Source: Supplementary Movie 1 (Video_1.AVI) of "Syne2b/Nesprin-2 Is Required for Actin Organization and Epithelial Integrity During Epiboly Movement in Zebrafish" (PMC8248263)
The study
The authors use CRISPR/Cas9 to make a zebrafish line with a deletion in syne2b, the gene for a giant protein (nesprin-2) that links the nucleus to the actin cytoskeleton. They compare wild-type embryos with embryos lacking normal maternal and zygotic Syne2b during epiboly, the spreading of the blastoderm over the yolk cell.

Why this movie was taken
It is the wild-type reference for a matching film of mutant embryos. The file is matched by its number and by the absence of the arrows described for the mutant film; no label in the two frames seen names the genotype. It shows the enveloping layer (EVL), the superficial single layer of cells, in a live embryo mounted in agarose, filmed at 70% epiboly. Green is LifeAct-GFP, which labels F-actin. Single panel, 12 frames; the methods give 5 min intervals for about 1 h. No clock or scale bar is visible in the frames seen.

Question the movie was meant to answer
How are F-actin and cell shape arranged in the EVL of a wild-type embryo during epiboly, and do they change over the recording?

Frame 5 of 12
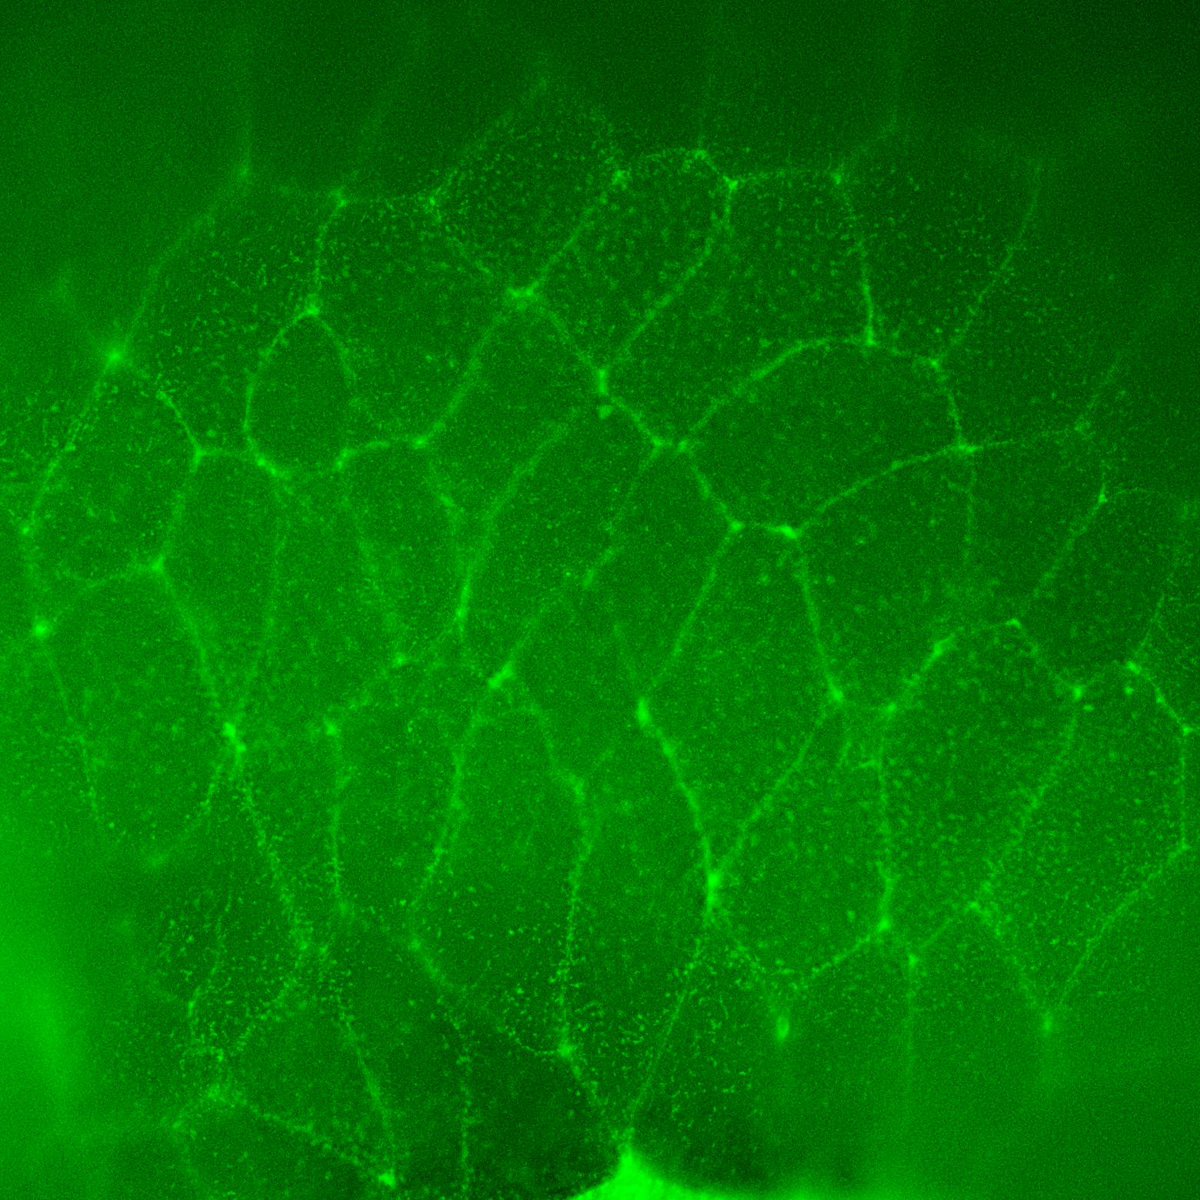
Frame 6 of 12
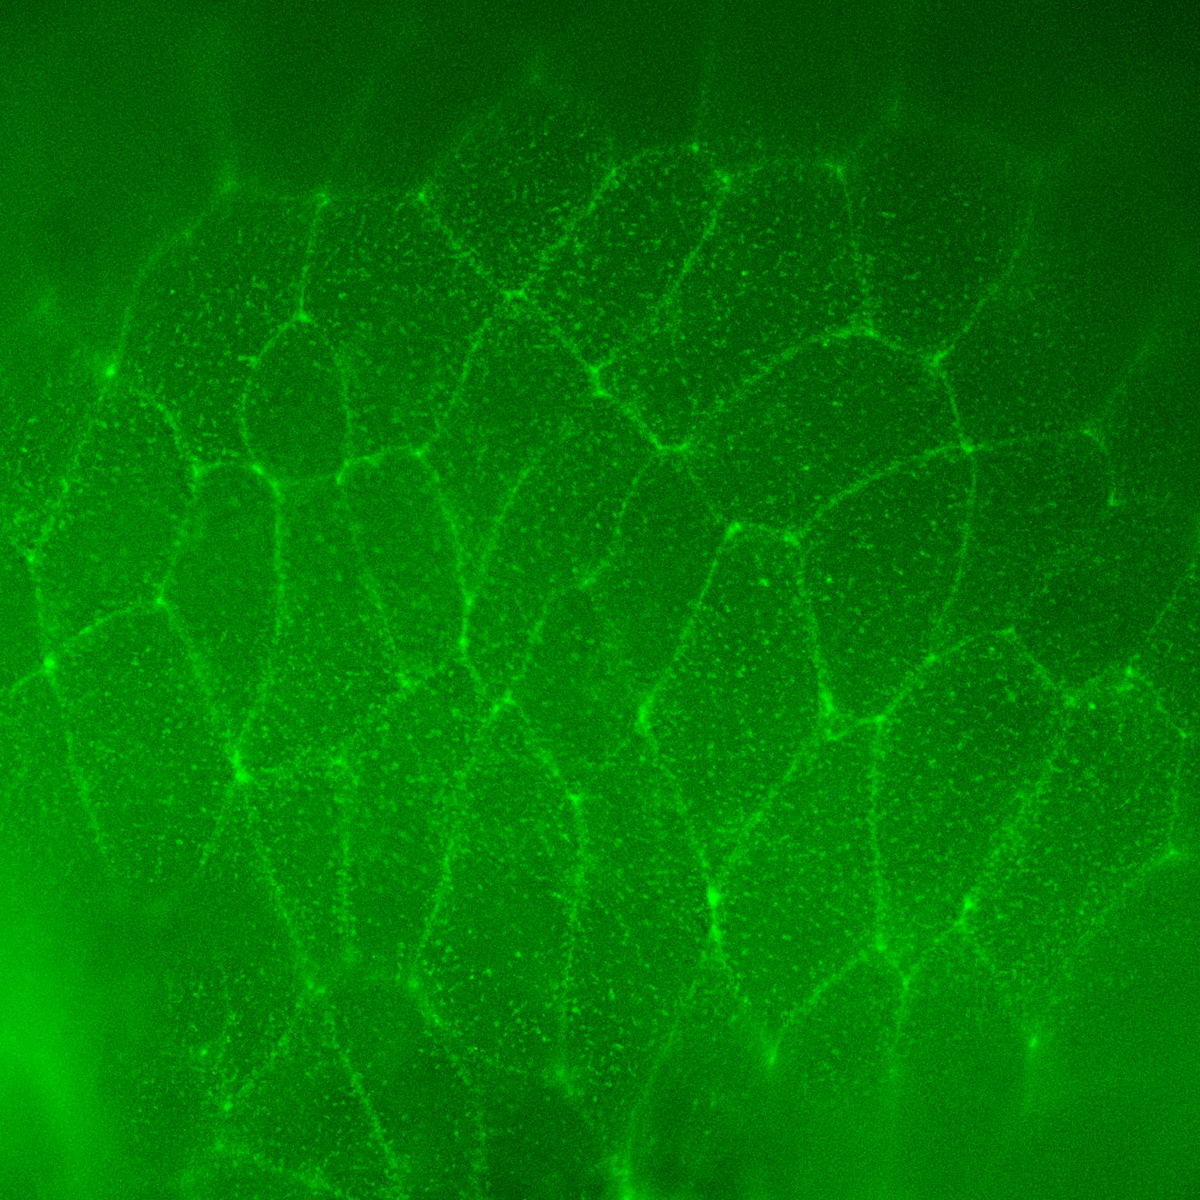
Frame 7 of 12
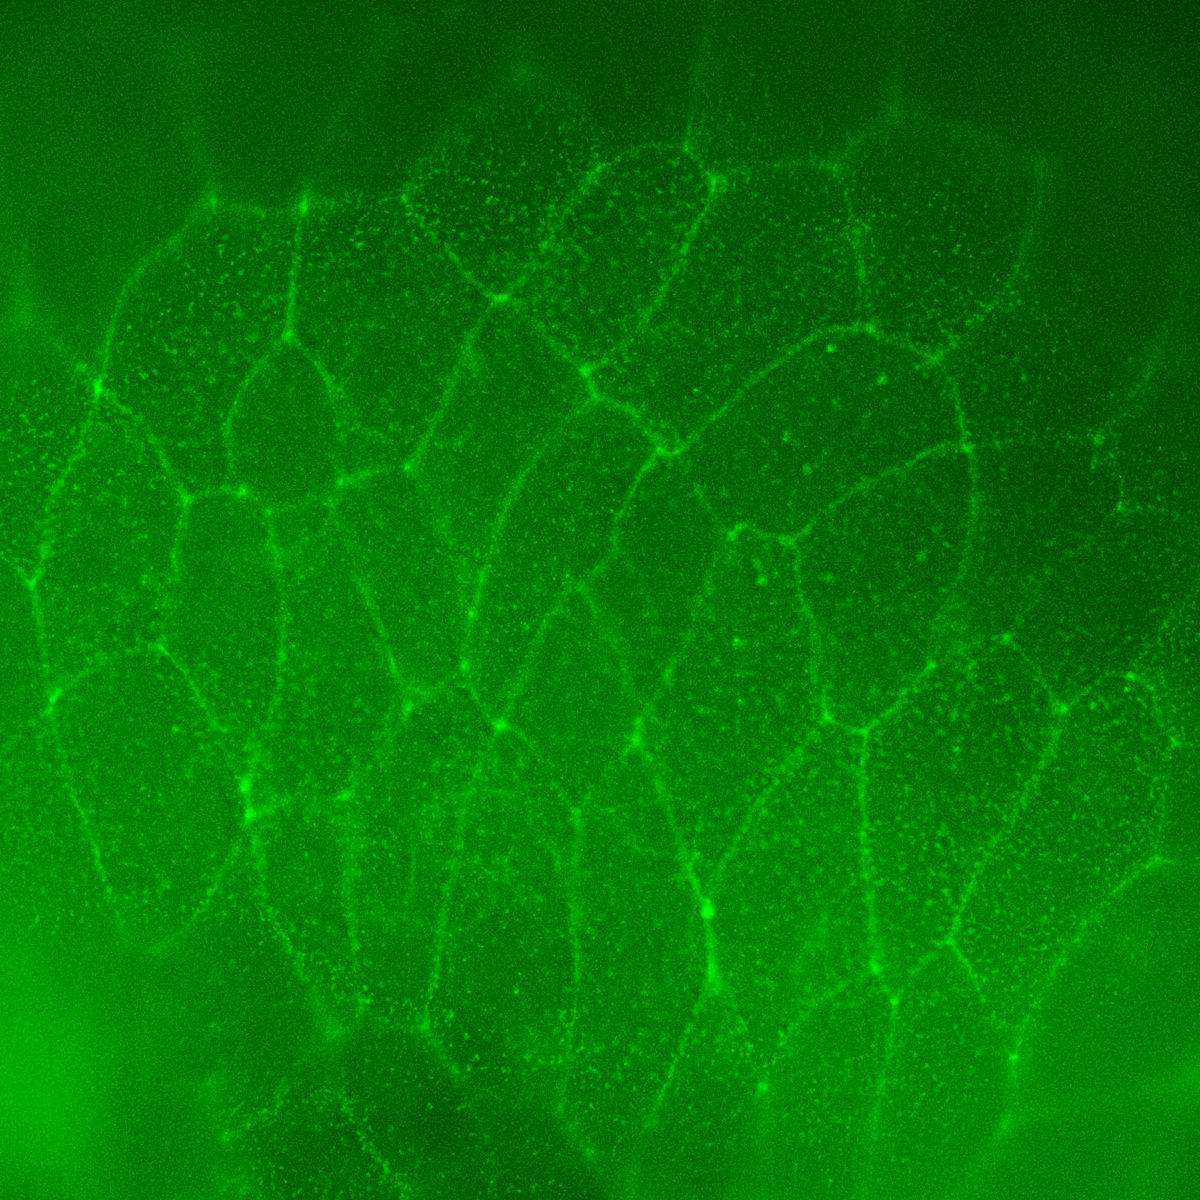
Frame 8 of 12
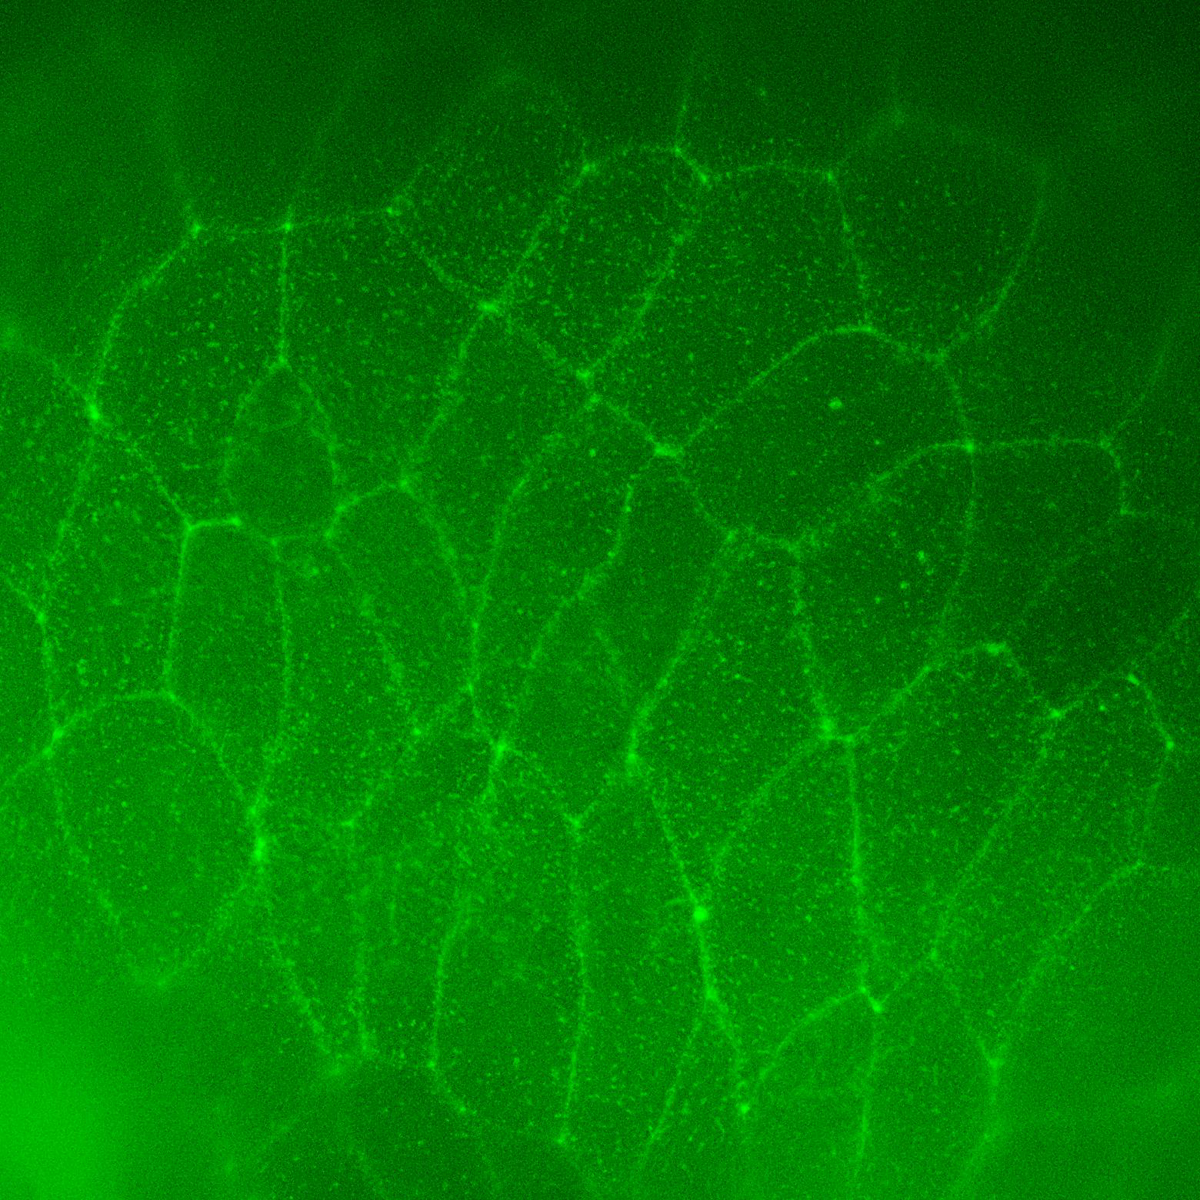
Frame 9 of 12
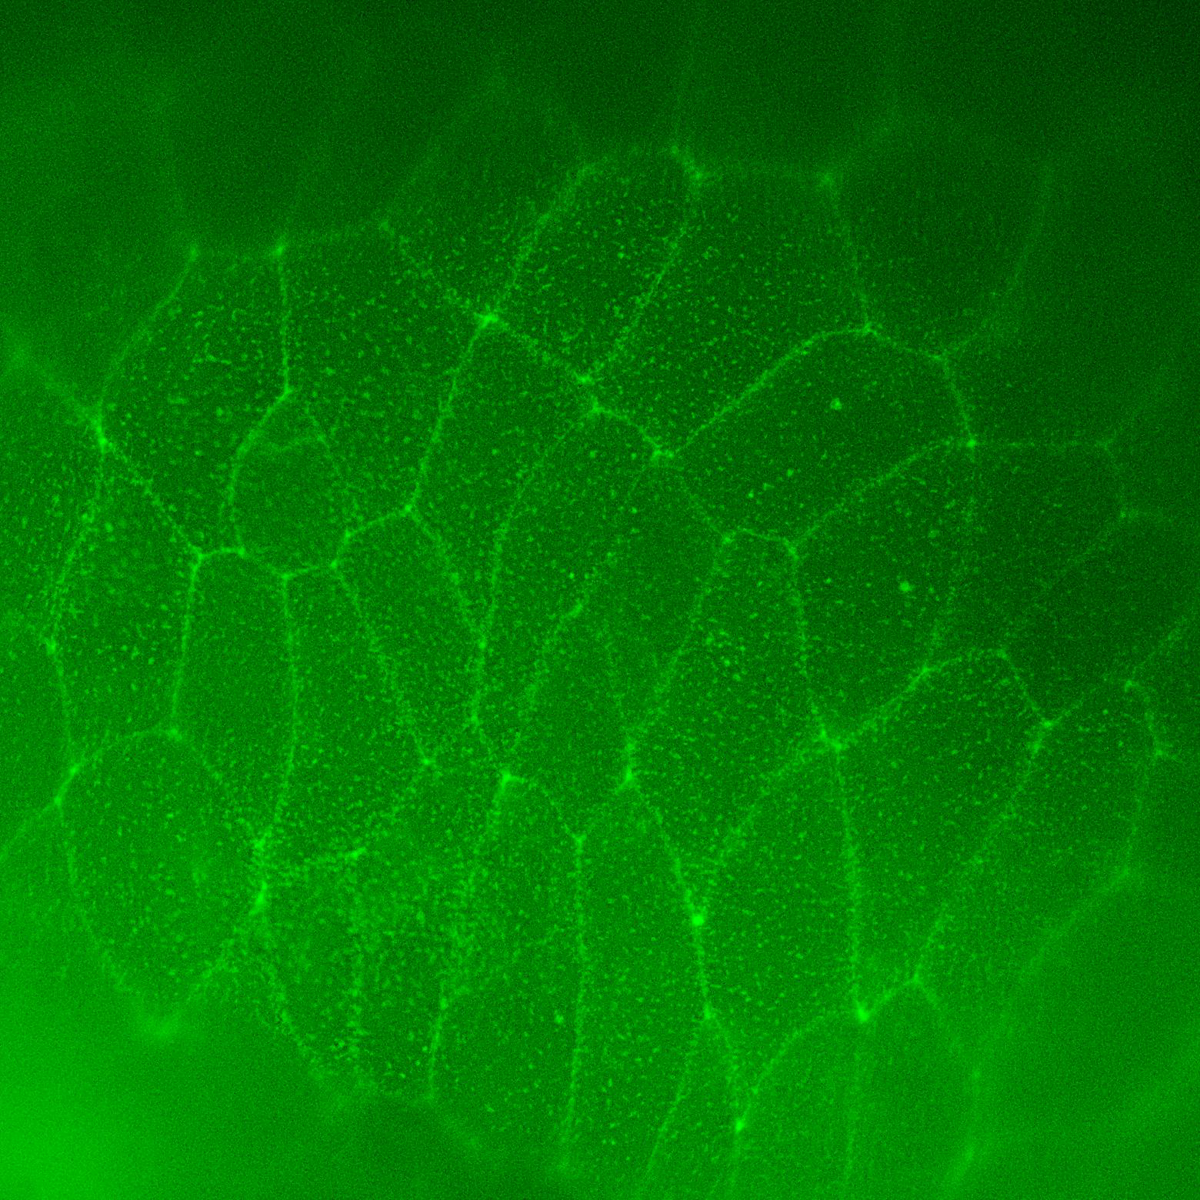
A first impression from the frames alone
A bright F-actin vertex almost stalls while more animal vertices on both sides keep moving vegetally. Seen: from about frame 7 the bright animal end of the new contact barely moves. In the same frames the converging transverse junction on the opposite flank, and the vegetal end of the other axial contact on the sliding-flank side, keep moving vegetally although both lie farther from the margin. The vegetal end of the stalled contact also keeps moving. Known: in a sheet towed from its margin, displacement should rise toward the margin, so a nearly still point below faster ones does not fit smooth stretching. Inference: the opening contact may push or pull its animal end back against the tissue flow, so local junction extension offsets the tow at one vertex. Whole-embryo rotation tilts the velocity field across the sheet, but would not easily leave a slow point between two faster ones.

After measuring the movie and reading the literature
Cell tip stops advancing after neighbour swap
In one normal zebrafish embryo, the tip of one surface cell almost stopped moving toward the yolk after a neighbour swap cut it off from the cell ahead, while junctions on both its sides slid past; this fits ordinary cell rearrangement, but the cause was not tested.

Two limits come first. This is one cell in one embryo, and no cut, force or myosin measurement exists, so the cause is inferred. The mutant film gave no comparable exchange to test.

During epiboly the enveloping layer is towed from its margin, so points nearer the margin should usually travel faster. The first reader saw a bright F-actin vertex nearly stop while points farther from the margin kept going. The near-stop is real: 17 px per frame in frames 2-7, then 3.4. After a linear fit that removes rotation and uniform stretch, the vertex lags by 82 px, the largest lag of 32 vertices; template and fork versions give 76 and 67 px and still rank first. Before frame 7 it was not an outlier. A fit to five right-flank points alone predicts only 46 px, so about half of the apparent lag is a left-right speed difference.

"A slow point below faster ones" needs narrowing. The vertices directly above it, on its own cell's animal edge, are equally slow (+11 and +15 px). The faster points lie on both sides of that same cell and slide down its outline: the left one halves its distance to the tip (180 to 89 px), and the right one closes from 232 to 211 px while the side above it lengthens. The summed lengths of the two sides change little.

In frames 1-3 this cell loses its edge with the leading cell, and its flanking neighbours meet beneath it. It lengthens 23% to frame 7, then 1%. My preferred inference is that it lost its tow and neighbours slid past. Three counts weaken this. Nine of 13 other axial spans also grew less after frame 7, although ten still grew 9-31%. One other span levelled off without an exchange scored at it. At a second opening contact the cell above kept lengthening, so levelling follows an exchange in one of two scorable cases. The levelling also came two to three frames after the contact opened. An active push or pull by the new contact is not excluded, but it is not needed.

Animal ends lagged in three of three opening contacts in this film; only one stalled.

The source paper does not report it. The nearest paper opened, PMC8034978, shows zebrafish enveloping cells leaving the margin as flanking cells make new contacts. Vertex sliding at conserved edge length is known in Drosophila (PMC6037471). What remains is one tracked example, a new case of a known kind.

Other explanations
Active push or pull by the new contact on its animal end (first reader), about 17%. For: the contact doubles in length; the lower right side of the cell shortens 9%. Against: lengthening and separating ends are what any resolving exchange shows; the tip never moves animally and stays the same distance from its cell's animal edge. Untested: needs a cut or a myosin marker; not excluded.

Regional slowdown plus left-right shear or tilt, about 17%. For: right animal vertices move 0-23 px and left ones 105-166 px; the right-only fit lowers expected motion to 46 px; 9 of 13 spans slow. Against: A is still slower than that fit and the largest outlier in linear and quadratic fits.

Mistracking, bead-versus-fork difference or focus, about 6%. For: bead and fork differ by up to about 25 px. Against: hand and template agree within 6 px at the end, the fork version still ranks first, and junctions at A stay sharp.

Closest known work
Nearest: PMC8034978 (opened by passages). Wild-type zebrafish EVL cells shrink their yolk edge, form rosette-like vertices resolving in about 22 min, and move to submarginal rows as flanking cells form new contacts. Same tissue, similar stage and type of event. Differs: those cells start at the margin, while this one is a row behind; no stalled vertex seen in the passages read. Left as new: one tracked example of a cell whose axial stretch levels off after losing its leading neighbour. The same paper finds junctions perpendicular to the margin recoil more slowly when cut than parallel ones, which does not favour a strongly tense new contact.

PMC6037471 (passages): Drosophila vertices slide independently along cell edges with total edge length conserved. Same near-constant flank length here; different tissue, and there in the contracting phase.

PMC10284850 (passages): model; cells elongate toward an exchange and relax after it. Same shape history in principle; theory.

PMC13139408 (passages): EVL model pulled at its margin, in which cells must slide and exchange neighbours; cites Keller and Trinkaus 1987 (not opened).

PMC4775222 (passages): Drosophila new contacts lengthen with contraction of the cells at their ends and bear tension; supports the active rival.

PMC13377027 (passages): says EVL intercalations are very few apart from late withdrawal from the margin.

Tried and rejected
Rotation and linear, then quadratic strain as full explanations: A stays the largest outlier.
Symmetric opening of the contact: its midpoint also lags by 40-48 px.
General rule that animal ends of opening contacts stall: B moves +63 (animal) versus +105 (vegetal), the left one about +123 versus +170 px by eye; 1 of 3 stalls.
General rule that a cell levels off after an exchange: 1 of 2 scorable; the third could not be scored because L10 drifted along an edge.
Earlier wording that neighbouring spans keep growing 27-32% was selective; the full count is given (10 of 13 grew 9-31%).
Tracks: L15, R_mid and R_low templates jumped and were replaced by hand positions; early tracks of L4, B_top and C failed the backward check, so early growth of spans using L4 or B_top is unreliable. Mutant tracks a, b, l and s were left out for low scores or jumps.
Micrometre scale: not possible.

